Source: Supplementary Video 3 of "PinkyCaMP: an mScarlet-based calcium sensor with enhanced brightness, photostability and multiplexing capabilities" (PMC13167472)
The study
The authors build PinkyCaMP, a genetically encoded calcium indicator based on the red fluorescent protein mScarlet, and test it in purified protein, cultured cells, brain slices and living mice with several imaging methods.

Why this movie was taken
It tests the sensor with a head-mounted miniature two-photon microscope (Mini2P, 1,064 nm excitation) in freely moving mice. Neurons in hippocampal area CA1 express PinkyCaMP from a virus with the CaMKII promoter (red emission, shown in grey; brighter when calcium rises) and are imaged through a hippocampal window. Each row is one mouse (Mouse 1 to 3). Left: camera view of the mouse, with its cable, in a 50 x 50 cm open field arena. Right: the fluorescence image from that mouse, about 360 x 360 µm, acquired at 15 frames per second. The printed clock (min:s) runs from 00:00 to 04:59. Scale bar 100 µm (right panels). The exact mouse strain and the movie's frame averaging are not stated.

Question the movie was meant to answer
What does PinkyCaMP fluorescence in CA1 look like over time while mice move freely, and does it change in individual cells?

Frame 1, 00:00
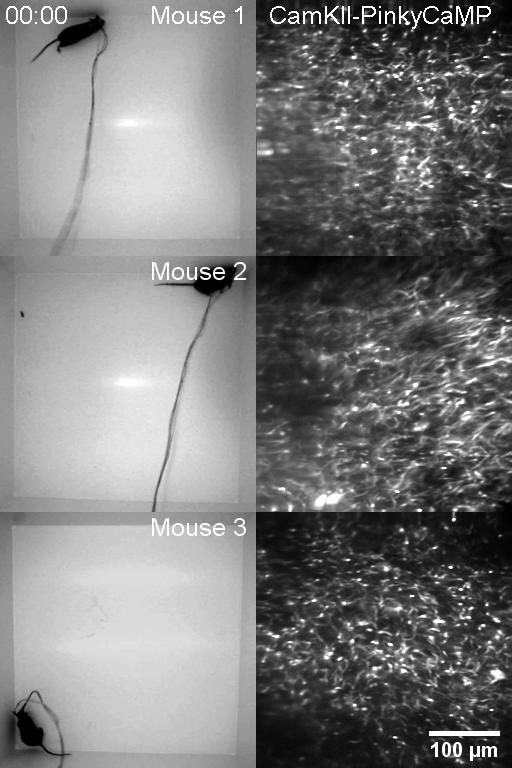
The system is the CA1 pyramidal network of three mice free to explore an open arena. CA1 pyramidal neurons integrate input from CA3 and entorhinal cortex, and in other work many fire as place cells when the animal crosses particular locations. Spikes open voltage-gated calcium channels, and dendritic calcium also enters through NMDA receptors. PinkyCaMP binds this calcium and brightens, then dims as pumps and exchangers clear it and the sensor unbinds. The CaMKII promoter biases expression toward these excitatory cells. The experiment asks whether single cells flicker independently above a stable background while the animal moves.

At the start, all three mice are beside a wall or in a corner, in keeping with the wall preference mice often show in open fields. PinkyCaMP fills a dense mesh of thin, curved profiles and bright spots, probably cytoplasm squeezed around packed nuclei along with dendrites. In Mouse 2 the profiles are longer and run more in parallel, perhaps because the optical plane cuts more processes lengthwise. A single frame cannot separate active cells from strongly expressing ones, and the brightest compact spots could also be accumulated sensor. Only rises and falls over time will reveal calcium activity.

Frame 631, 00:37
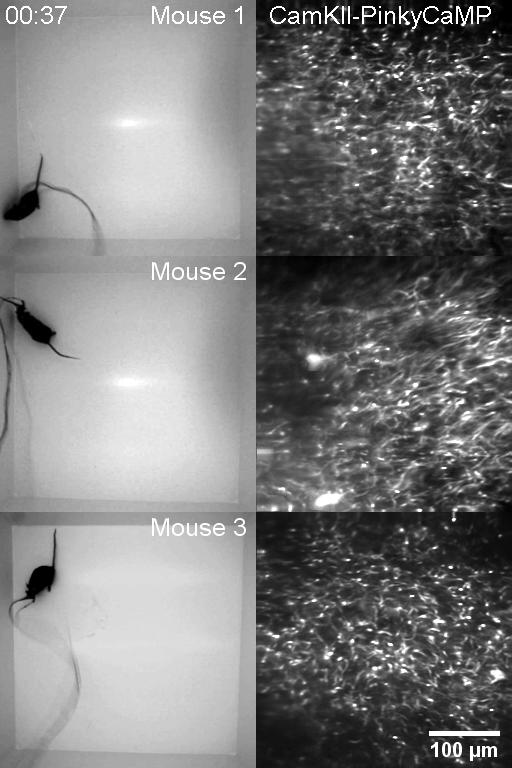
A small set of CA1 neurons is now firing in separate short bursts in all three mice while their neighbours stay near baseline, the sparse pattern expected of this network. In Mouse 1, one soma lights at 00:09, two more together at 00:13, and others at 00:15, 00:20 and 00:30; the first fires again at 00:25. Mouse 3 gives an intense single-cell transient at 00:17 and smaller ones near 00:30. In Mouse 2, a soma-sized profile that was faint early on bursts at 00:31 and 00:33 beside one wall, returns to baseline, then flares again at 00:37 beside a distant wall, so a single place field is not evident. Spike bursts probably drive these rises.

The mesh stays motionless and almost noise-free while the mice run, so the images have evidently been motion-corrected and denoised. Its stillness alone cannot exclude a focus shift, but different cells rising at different times argue against one.

Mouse 1's bright profile at the field's edge glows until about 00:11, again from 00:16 to 00:26, and then fades, favouring calcium over accumulated sensor; Mouse 2's bright patch remains ambiguous.

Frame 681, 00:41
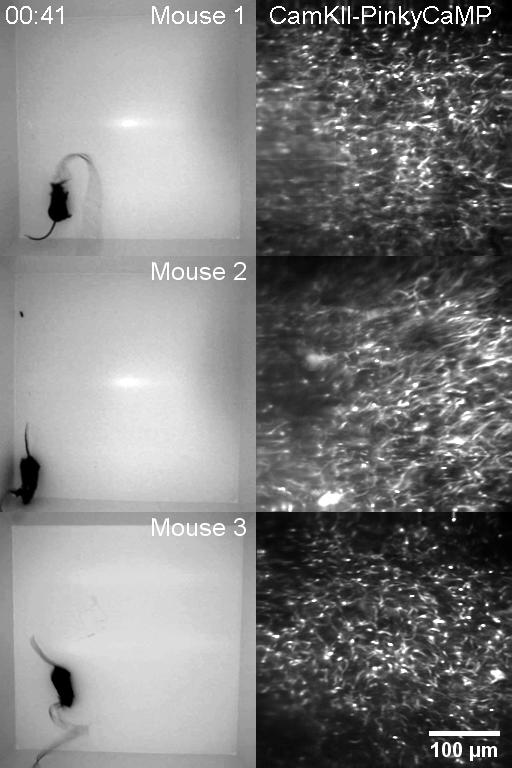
In Mouse 2, the CA1 neuron that flared again at 00:37 is now returning toward baseline, probably because its firing has stopped, so calcium extrusion and sequestration outpace entry. It peaks at about 00:38, then dims over roughly two to three seconds to a faint patch at 00:41. This gradual fall probably combines calcium clearance with unbinding from PinkyCaMP, perhaps slowed further by a few late spikes. Its gap just before this flare shows that renewed bursts, rather than one slow decay, kept it visible since 00:31.

Two other soma-sized profiles, one above this cell and one at the opposite edge of the field, brighten around 00:38 and fade soon after. The one above was also lit at 00:10, when the mouse was beside almost the same stretch of wall, as a place cell could be, although two passes are too few to show it.

The decline coincides with Mouse 2 turning from the wall and running along it to the corner. Its persistent bright patch is still lit, so accumulated sensor remains possible there. Mice 1 and 3 move without clear somatic transients in these few seconds.

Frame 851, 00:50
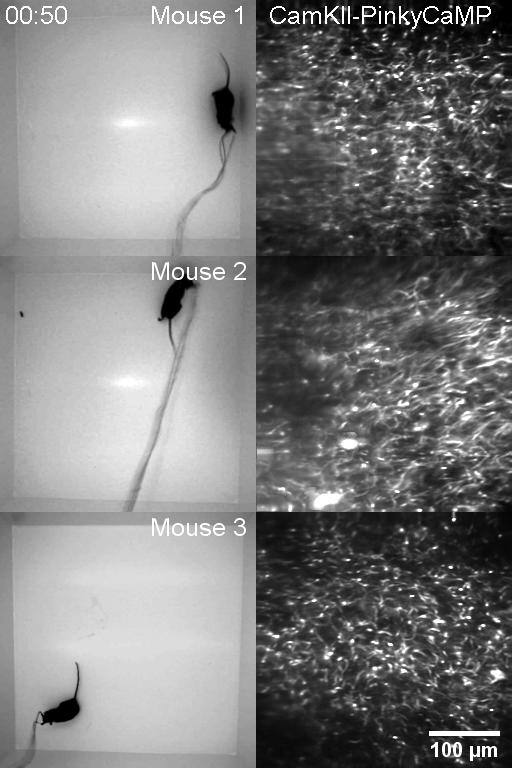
Activity is passing to other CA1 neurons in all three mice. In Mouse 2, the cell that was fading at 00:41 reaches background, and several other profiles brighten between 00:45 and 00:49. At 00:50 a soma-sized cell goes from inconspicuous to intensely bright within about one second, faster than the earlier cell's decline. Calcium probably floods in during a burst of spikes, whereas clearance and sensor unbinding are slower.

The core of Mouse 2's persistent patch stays bright, but a lobe beside it, dark at 00:42, lights up from 00:49. An active neighbour next to a constantly bright object therefore explains the apparent growth; the core may still be accumulated sensor.

Mouse 2 meanwhile runs along one wall, turns at the corner and crosses to the opposite wall. Different cells firing along this path would suit place coding, but speed, turning or chance could also explain a single pass. In Mouse 1, one mid-field cell fires strongly at 00:42 by one wall and again at 00:49 in a distant corner. Mouse 3 stays in one area, yet one cell fires at 00:46, the same profile that was intensely lit at 00:17, and another at 00:47.

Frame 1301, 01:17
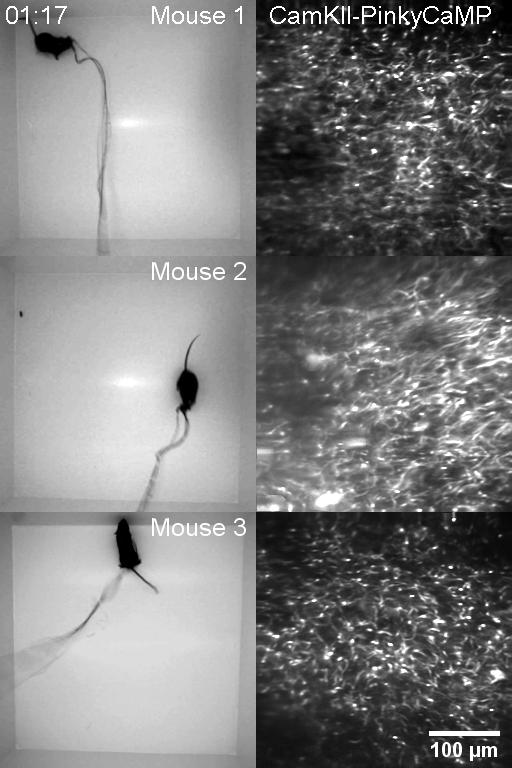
In Mouse 2, the CA1 neuron that flared at 00:50 fires twice more: it fades by about 00:55, lights at 01:06 and dims, then is bright again from about 01:12 until it fades around 01:17. This argues for repeatable calcium entry and clearance in one cell. The first two bursts come along the same wall and the third in the next corner, so a broad place field remains possible. The cell that was lit at 00:10 and 00:38 fires from 00:52 as the mouse approaches and enters the corner it had visited both times, a stronger hint of place coding. The long-watched cell of 00:31 is lit again at 01:10 and, diffusely, at 01:17.

Mouse 1 has single-cell transients at 00:55 and 00:57, then lingers near one corner: two cells are lit at 01:09, one of them flares again after 01:12 as a third joins, and all are fading by 01:17. They may share input linked to that place. At 01:15 one side of its field also drops in brightness in a single step, in coarse blocks, which is an image-processing change and not neural activity.

Mouse 3 gives clear transients while staying near its corner, notably at 00:55 and 01:05.

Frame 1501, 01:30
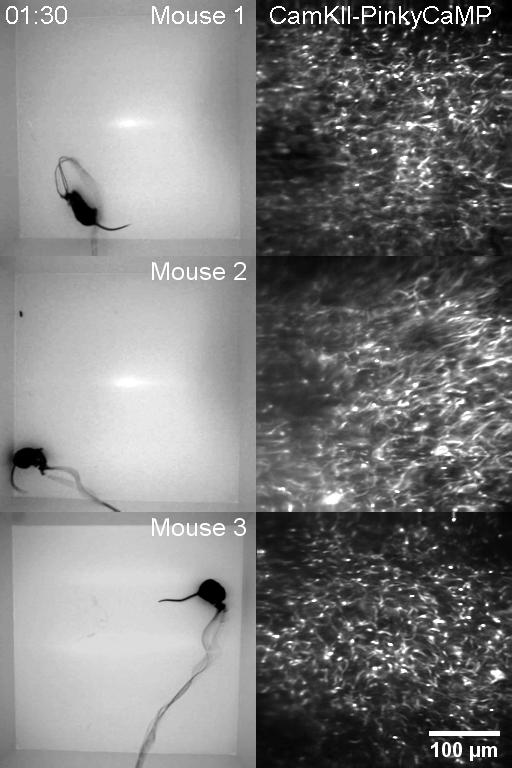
In Mouse 2, activity passes through several CA1 neurons in turn as the animal follows the walls around two corners. The diffuse profile lit at 01:17 fades by about 01:20, favouring a brief calcium rise. A large soma-sized profile beside the persistent patch is inconspicuous at 01:24, intensely bright at 01:25 and near background by 01:28, when two profiles deeper in the field are lit. These have dimmed somewhat by 01:30, as a further soma-sized profile brightens and stays lit. These are probably separate spike bursts. Different cells firing at successive positions would suit place coding, but turning, speed or chance remain possible without repeated passes. The persistent patch looks smaller because the active lobe beside it falls silent after about 01:19, while its core stays bright.

Mouse 1 fires one cell clearly at 01:18 near its corner, then runs along the walls with weaker single-cell rises at 01:24 and 01:26, so running is not silent here.

Mouse 3 turns near one wall while one cell is clearly lit from 01:22 to 01:26, and the cell seen at 00:17 and 00:46 fires again at 01:28. Its compact bright spot at the field's edge persists, so accumulated sensor or strong expression remains possible there.

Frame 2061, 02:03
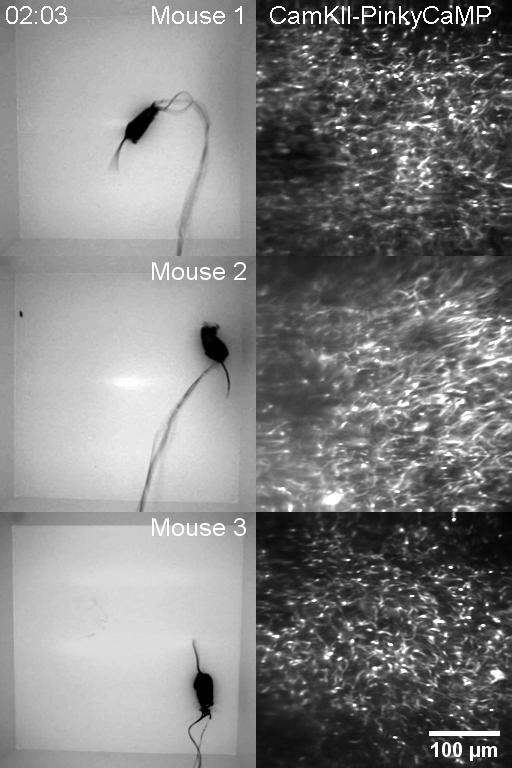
Single CA1 neurons keep firing briefly over a quiet background in all three mice. In Mouse 1, one soma-sized profile is inconspicuous at 01:40, intensely bright from about 01:46 and near background by 01:52. A strong spike burst probably loaded this cell with calcium, which was then cleared as PinkyCaMP released it. The mouse is in a corner at 01:46 but was near the same corner at 01:35 without this cell lighting up, and the cell fires again at 01:58 further along the wall, so position alone does not set its firing. Other cells in this mouse light at 01:42, 01:53 and 01:59.

In Mouse 2, several cells light together around 01:46 to 01:51 as it enters and pauses in the corner of the earlier visits. One lies within a soma's width of the cell that was lit there on each of those visits, and could be the same one. Another soma-sized cell is lit from 01:55, peaks again near 01:59 and fades by 02:03, although the animal is by then still beside the same wall.

Mouse 3 stays mostly along one wall while cells fire in turn: at 01:37, 01:38, 01:41 and 01:44, the last brighter again at about 01:52. Changing place is therefore not needed to recruit its cells.

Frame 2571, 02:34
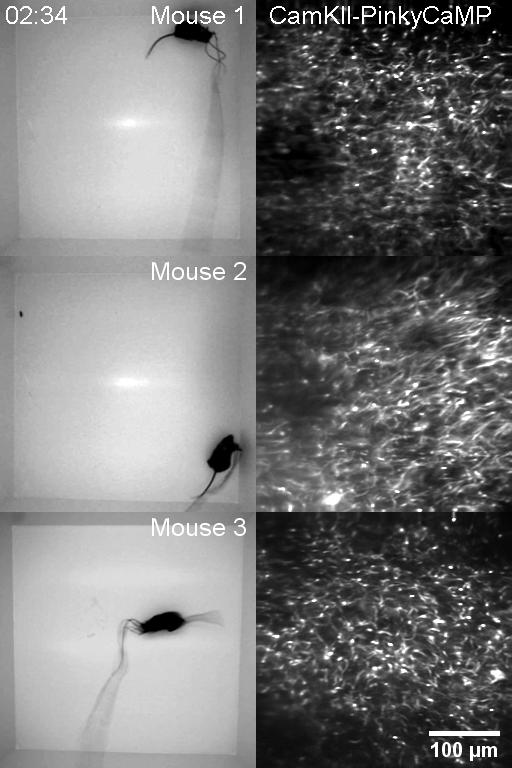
Mouse 1's CA1 network is handing activity from one small group of neurons to another as the animal makes almost a full lap of the walls. A soma-sized profile in mid-field is strongly lit at 02:18, just after a cell near it at 02:16, and both are at background by about 02:20. Two further cells light at 02:25 to 02:26 in the next corner, and at 02:28 to 02:30, along the adjoining wall, three more follow, all dim by 02:34. Each rise was probably a spike burst, its calcium cleared within seconds. Different cells at different wall positions would suit place coding, but one lap cannot exclude speed or heading.

Mouse 2 also circles the arena. At 02:10 the profile lit at 01:46 fires again in the same corner. By contrast, a profile at the field edge is lit at 02:07 near one side and at 02:28 on the opposite side, so a single place field is not evident for it. The cell beside the persistent patch, last strongly lit at 01:25, fires at 02:17 along the same wall.

Mouse 3 gives clear single-cell transients at 02:09, 02:17, 02:23 and 02:25, some while it hardly moves; the cell at 02:23 is the one first seen at 00:17.

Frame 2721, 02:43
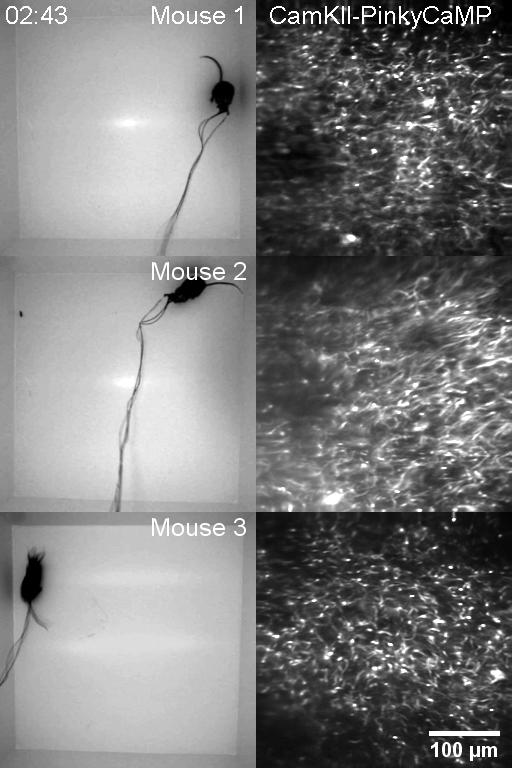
CA1 neurons in Mouse 1 switch on while the animal barely changes position. It has stopped beside a wall by about 02:39, yet a soma-sized profile near the field edge becomes intensely bright only at 02:41 and stays lit at 02:43, when a second, fainter profile on the opposite side of the field is also raised. Since location hardly changes, position alone cannot explain the timing. A spike burst probably drives each rise, perhaps triggered by head movement, a sensory cue or internally generated activity, which in other work recruits CA1 cells during pauses.

In Mouse 2, two mid-field neurons about 55 µm apart peak together at 02:37 as the animal runs along a wall, then fade over the next two to three seconds. They may share input, and their firing was evidently brief. The persistent patch remains lit.

In Mouse 3, the cell last seen at 02:23 fires at 02:36 as the animal crosses the floor, at a different place from its earlier bursts. Two others follow at 02:39 and 02:42, after it reaches the wall and moves along it, so crossing, pausing and moving along the wall each coincide with firing in a different cell.

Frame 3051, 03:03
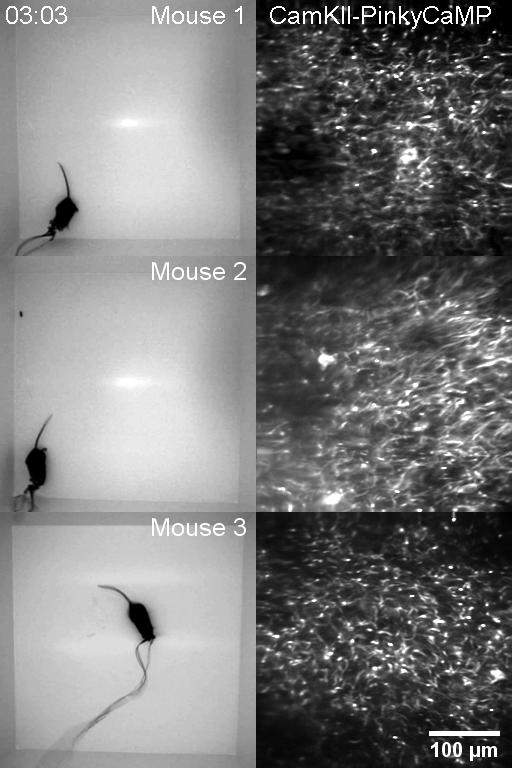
In Mouse 1, one CA1 cell keeps firing through the whole pause and stops as the animal leaves. The edge cell lit at 02:43 rises and falls several times beside the wall, is bright again at 02:51, and fades only by about 02:56, once the mouse has moved off. Location-specific firing during immobility is known in CA1 from other work [PMC5576488], although one pause cannot show that here. As the animal crosses open floor, two other cells are intensely bright between 02:54 and 02:57 and back near background by 02:59. At 03:03, near a corner, a mid-field cell is bright with weaker signal around it.

In Mouse 2, two cells about 55 µm apart are intensely lit near one wall from 02:48 and fade by about 02:54. One is the cell beside the patch, now firing on this wall for the third time. Another cell fires three separate bursts, near 02:54, 02:58 and 03:03, although the mouse crosses from one corner area to the opposite wall. One compact place field would not explain this cell.

In Mouse 3, the cell first seen at 00:17 fires clearly from 02:57 to 03:02, peaking at 03:00, as its pause near a corner ends.

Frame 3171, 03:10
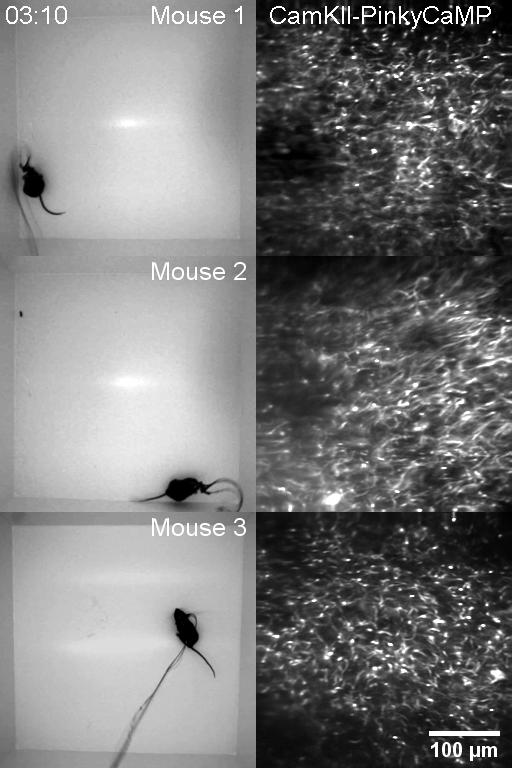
The CA1 neurons that were lit at 03:03 now fall silent, and in Mouse 2 this happens while the animal stays put. The cell with the three bursts is still bright at 03:03, largely dimmed at 03:05 and at background by 03:06, although the mouse does not move off until about 03:07. Firing therefore probably stopped without a change of place, perhaps as an internal or sensory input ended. A different profile near the opposite edge of the field, faintly raised since 03:02, flares at 03:06 just before the mouse leaves and fades by about 03:09, so this burst too began in place. The persistent patch remains visible.

Mouse 1's mid-field cell fades by about 03:05. As the animal settles beside the wall, another cell brightens moderately from about 03:07 and stays lit at 03:10. Like the edge cell during the earlier pause, it is recruited around the time the mouse stops, at a different stretch of wall.

Mouse 3 runs across the floor to a wall and back inward without a clear transient.

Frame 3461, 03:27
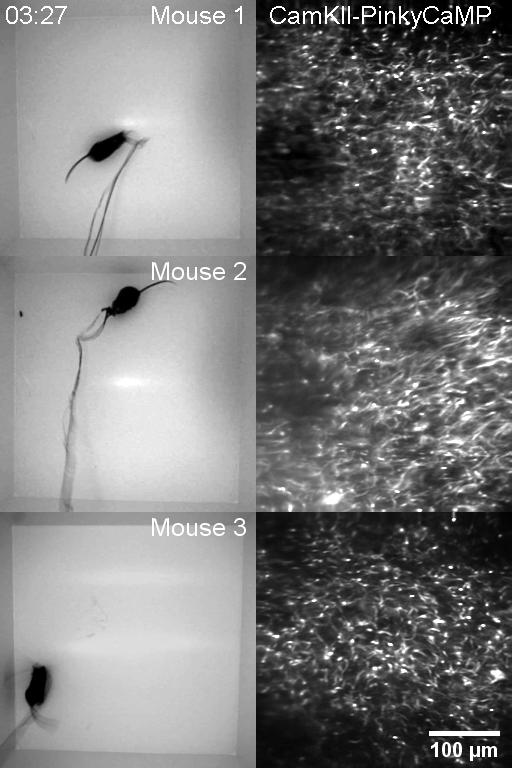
CA1 cells in all three mice keep firing singly, several of them while the animals stay put. In Mouse 3, a soma-sized profile that is inconspicuous at 03:21 becomes bright at 03:24 as the animal turns in a corner, and is near background by 03:27, with a second cell lit beside it in time; another had fired more weakly at 03:17. A short spike burst in each cell is the likely cause, as in this mouse's earlier transients.

In Mouse 2, a profile lights up at 03:11 and is near background by 03:16 without the animal leaving its wall position, and two more fire there together at 03:19. After it crosses to the opposite wall, a different cell is bright at 03:24 and dark by 03:27. The persistent patch remains lit.

In Mouse 1, the cell that brightened at 03:07 goes on flickering until about 03:23, throughout the animal's stay at the wall, while others fire briefly at 03:15 and 03:17. It dims before the mouse leaves at about 03:25; a further cell then lights up at 03:26. Sustained firing at one resting place would suit location or an internal state; head movement or sensory cues could drive the brief bursts.

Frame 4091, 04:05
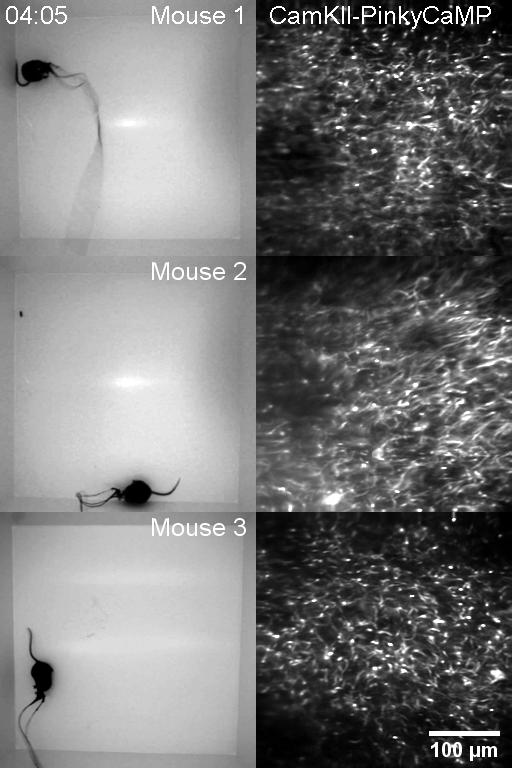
Single CA1 neurons keep firing in short bursts in all three mice, and Mouse 2 shows both place-like and place-independent firing. One soma-sized profile is bright around 03:30 to 03:33 beside one wall, near background at 03:40 and 03:46, and moderately lit again at 03:52 by the opposite wall, so one compact place field does not explain it. The cell beside the persistent patch instead fires at 03:50 and again at 03:57, both times by the wall where it had fired at 01:25, 02:17 and 02:48. A second cell deeper in the field, lit with it on that wall before, joins at 03:58. The profile tied to the far corner lights again at 03:33 as the mouse passes that corner.

Mouse 1's mid-field group and a cell to one side are lit between 03:30 and 03:35, and a different soma is intensely bright at 03:46, in the corner. It is dark by 03:52 although the animal stays nearby, so its burst ended without a large change of place.

In Mouse 3, the cell first seen at 00:17 is strongly lit from 03:39 to 03:42 by a wall, and stays dark when the animal returns close to that spot at 03:52. Another cell is clear at 03:59.

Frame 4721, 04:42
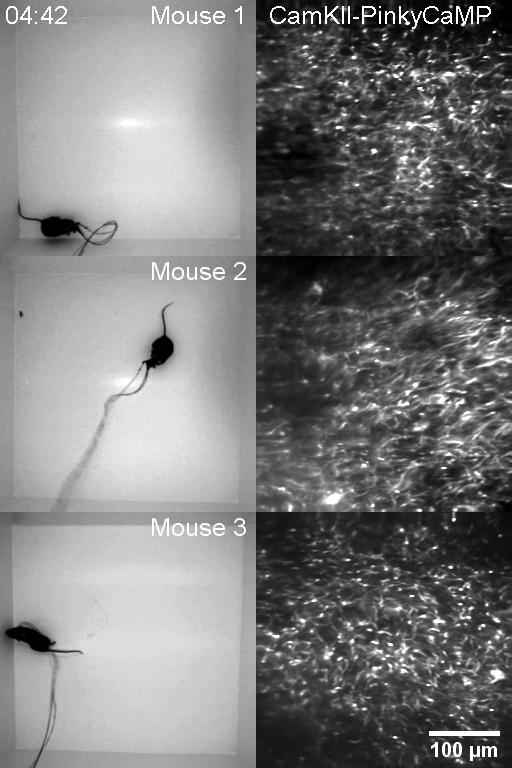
In Mouse 1, several CA1 neurons fire while the animal lingers at a wall for most of this interval. One soma rises and falls from about 04:20 and is intensely bright near 04:28, with others lit at 04:25, 04:29 and 04:32, the last two as the mouse starts to leave. A stationary animal can therefore recruit a changing set of cells, perhaps through head movement, sensory cues or internal activity.

In Mouse 2, the cell beside the patch fires at 04:08, still by its usual wall. A mid-field, soma-sized profile then rises in several bursts from about 04:13 to 04:18 as the mouse moves to and along another wall, and is back at background by about 04:24 after the animal has stopped near that wall. Calcium probably surged with each burst and was cleared within seconds. Another profile near the field edge starts to rise at about 04:39 and is lit at 04:42, although the mouse has only turned slightly on open floor. A change of place therefore cannot explain its timing; head direction, a sensory cue or internal activity might. The persistent patch remains lit.

Mouse 3 ranges widely, with one clear transient lasting from 04:14 to 04:17 and a brief one at 04:32 in the cell first seen at 00:17.

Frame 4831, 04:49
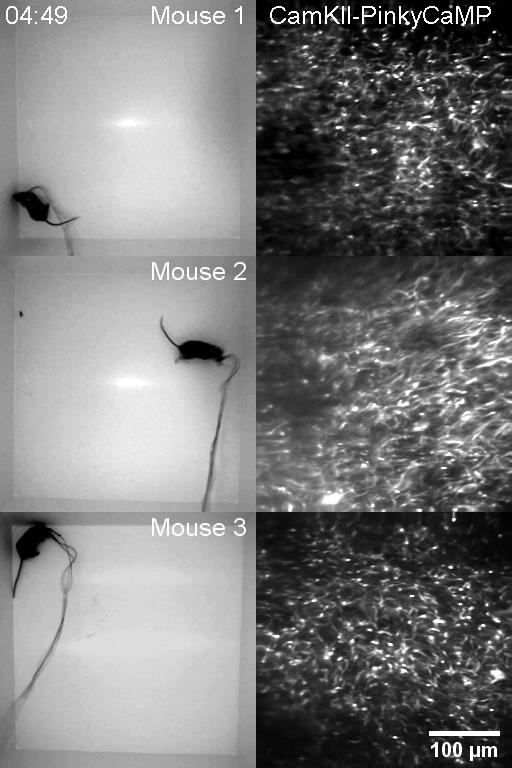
In Mouse 2, the CA1 neuron that lit up at 04:42 falls silent while the animal stays put, so the end of its burst, like its start, does not need a change of place. Its soma-sized profile has dimmed by 04:44 and is at background by about 04:46, whereas the mouse does not turn away toward the wall until about 04:48. Spiking probably stopped, letting calcium clearance and PinkyCaMP unbinding take over within seconds. Another profile lights at 04:45 with the mouse still in place; it is the one previously lit in the far corner, so its firing is not confined there. The whole field, including its dark margins, also brightens toward 04:49. Similar slow swings run through the recording in all three mice, so background light is likelier than a burst shared by neurons, though neuropil activity could contribute.

Mouse 3 gives another brief transient: a soma-sized profile rises at 04:43, peaks at 04:45 and is near background by 04:47, just as the animal leaves its wall position for the corner. Its input could relate to place or to preparing to move.

In Mouse 1, a mid-field cell fires at 04:44, and another near one side lights abruptly at 04:49 while the animal stays in its corner area.

